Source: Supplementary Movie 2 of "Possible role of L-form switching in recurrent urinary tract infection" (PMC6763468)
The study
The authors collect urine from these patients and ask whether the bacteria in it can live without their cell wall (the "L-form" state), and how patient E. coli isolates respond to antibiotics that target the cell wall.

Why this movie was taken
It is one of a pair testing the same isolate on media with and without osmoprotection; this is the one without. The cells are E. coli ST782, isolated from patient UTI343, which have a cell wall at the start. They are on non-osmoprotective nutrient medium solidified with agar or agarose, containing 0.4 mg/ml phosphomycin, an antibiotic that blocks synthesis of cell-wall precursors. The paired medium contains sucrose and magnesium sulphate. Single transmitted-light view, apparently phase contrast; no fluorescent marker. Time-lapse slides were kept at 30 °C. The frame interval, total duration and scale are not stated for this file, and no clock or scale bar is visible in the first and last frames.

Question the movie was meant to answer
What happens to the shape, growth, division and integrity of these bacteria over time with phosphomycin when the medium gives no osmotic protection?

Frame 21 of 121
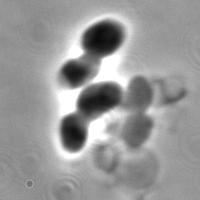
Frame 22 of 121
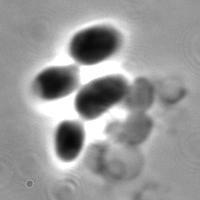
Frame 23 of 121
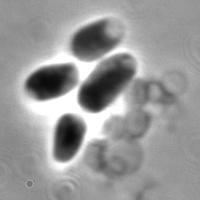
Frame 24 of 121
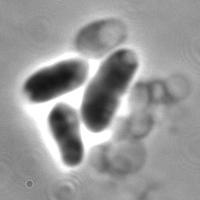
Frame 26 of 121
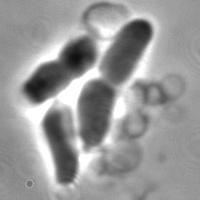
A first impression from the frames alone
Elongation does not slow before lysis, and continues at the same pace through the interval when the cell pales. Seen: judged by eye from the contact sheets, this cell's end-to-end length rises by roughly a fifth to a quarter in every interval from 22 to 26, apparently as fast as or faster than the founder family earlier. This happens despite polar and flank gaps. The enlargement at frame 26, which the notes read as water entry through a failed inner membrane, is about the same step as in the intervals before it, when the core was still dark. Established: phosphomycin blocks MurA, and elongation normally needs new peptidoglycan. Inference: growth may not be braked by the lack of precursors, so wall cutting and membrane expansion run on until rupture; the frame 26 step may be ordinary growth with paling late in the interval, not osmotic swelling.

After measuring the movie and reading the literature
One drugged bacterium lengthens steadily until it pales
One of seven followed bacteria dying under phosphomycin lengthened without slowing into the frame where it had paled and a second kept pace to its last dark frame, but four others slowed or stopped, and continued E. coli envelope growth without wall synthesis up to lysis has already been published.

Phosphomycin blocks wall precursors. The first reader thought one late cell kept elongating at its old pace through the interval when it paled, and read this as growth not braked by lack of wall.

First, what speaks against it. I followed seven lysing cells. Two kept their length pace to the last step measured (D and F2a), one was ambiguous, and four slowed, stopped or shrank. No untreated control or wall label exists, so cause and mechanism are untested. The claim holds for the named cell, not for the family.

In that cell, length rises 23, 26, 21 and 33% from frame 22 to 26, then falls 8% (similar). Early cells gained about 13–25% per frame. Frames are five minutes apart, from matching Fig. 4b by eye. So it does not slow. But the last length step is nearly twice the previous one in pixels, the reader's own refutation. By area the gains are 35, 26, 20 and 26%, and width falls slightly, so reshaping or straightening of two half-separated daughters probably supplies the excess.

Nor does paling arrive only in that interval: axis grey climbs 32, 49, 60, 80, 99 from frame 23 to 27. I had taken this as flat mass; summing contrast over the whole outline gives a further 14% gain in the last step, so that estimate is withdrawn. Contrast does lag area in three late cells, but also, less, in a healthy early one, and phase contrast is not linear in mass.

The sibling drops from 30 to 18, 4 and -3% as a flank gap opens, then gains 16% once pale. A cousin slows from 32 to 14% before a bend-affected step. In Movie 5, another isolate, three of three rods still lengthen in their last dark interval, all slightly slower than at first, and none pales beforehand. In Movie 1 only family area was measured; it keeps rising.

The source paper says cells divide, bulge and lyse within 2.5 h and gives no growth rate in the passages and Fig. 4 that I read (supplements 14, 37, 38). PMC10350831 already showed, with fosfomycin at 30 °C, that surface growth continues almost unperturbed after insertion stops until lysis, and credited wall-cleaving enzymes. What is left is mixed behaviour in one bulged family. That surface outruns mass before lysis I put at 8%. Verdict: true of one cell, not general, and already known in kind.

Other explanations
1) Osmotic swelling explains D's 25-26 step. For: largest length step, paling, shrinkage next frame. Against: ordinary area step, width falls. About 0.3.
2) Geometry: cells rotate into the focal plane and half-separated daughters straighten. For: E and C start very dark and short; E narrows 28→24 px while lengthening; D is constricted. Against: D area rises 2.6-fold and its phase deficit 1.85-fold. About 0.35 as a substantial part.
3) Wall synthesis not fully blocked. For: ordinary divisions for about 50 min; no wall probe. Against: bulging and lysis from frame 16. About 0.2.
4) Growth is braked and D is the exception. For: 4 of 7 cells slow or stop; 3 of 3 Movie 5 rods slow mildly. Against: the stalls in B and E coincide with visible envelope failure, and F1a slows in length while widening. About 0.25.
5) Segmentation or halo error: about 0.05 for D; larger for E, whose area ratios range 0.83–1.25 across settings. Rivals overlap and do not sum to one.

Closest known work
Nearest: PMC10350831 (EMBO J 2023; opened). E. coli with 500 µg/ml fosfomycin at 30 °C: surface and mass growth almost unperturbed after MreB motion and mDAP insertion stop, up to sudden lysis; 15–30% more area, widening, slightly reduced length rate; credited to wall-cleaving enzymes. Same: species, drug, similar dose, temperature, core conclusion. Differs: lab strains kept from dividing, controls, mass and insertion measured. Left as new: only that one dividing, bulged clinical-isolate family shows mixed behaviour.
PMC8372035 (opened in passages): beta-lactam bulging in seconds, swelling in minutes, then lysis; no pre-lysis elongation rate in those passages.
PMC7991099 (opened in passages): fosfomycin or penicillin G L-form conversion; outer membrane outgrows inner in low magnesium, then lysis; bears on the gaps.
PMC9437589 (not opened, abstract opening): surface-to-mass coupling in B. subtilis.

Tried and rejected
Tests needed: every lysing cell to its last dark frame (run, a check: against a general claim); repeat in another movie (run, checks: mixed); summed phase deficit instead of area times axis grey (run, a check: withdraws my earlier 'mass flat' estimate); untreated control, wall-insertion label, finer time steps (cannot be run here). Rejected: fixed grey contours (cut off gaps); whole-field dark area after frame 15 (lysis removes area); founder frames 1-3 as reference (tilted); a pale-only frame 26. A check crashed at its Movie 5 part, rerun in 29. One search on single-cell fosfomycin killing found nothing closer.

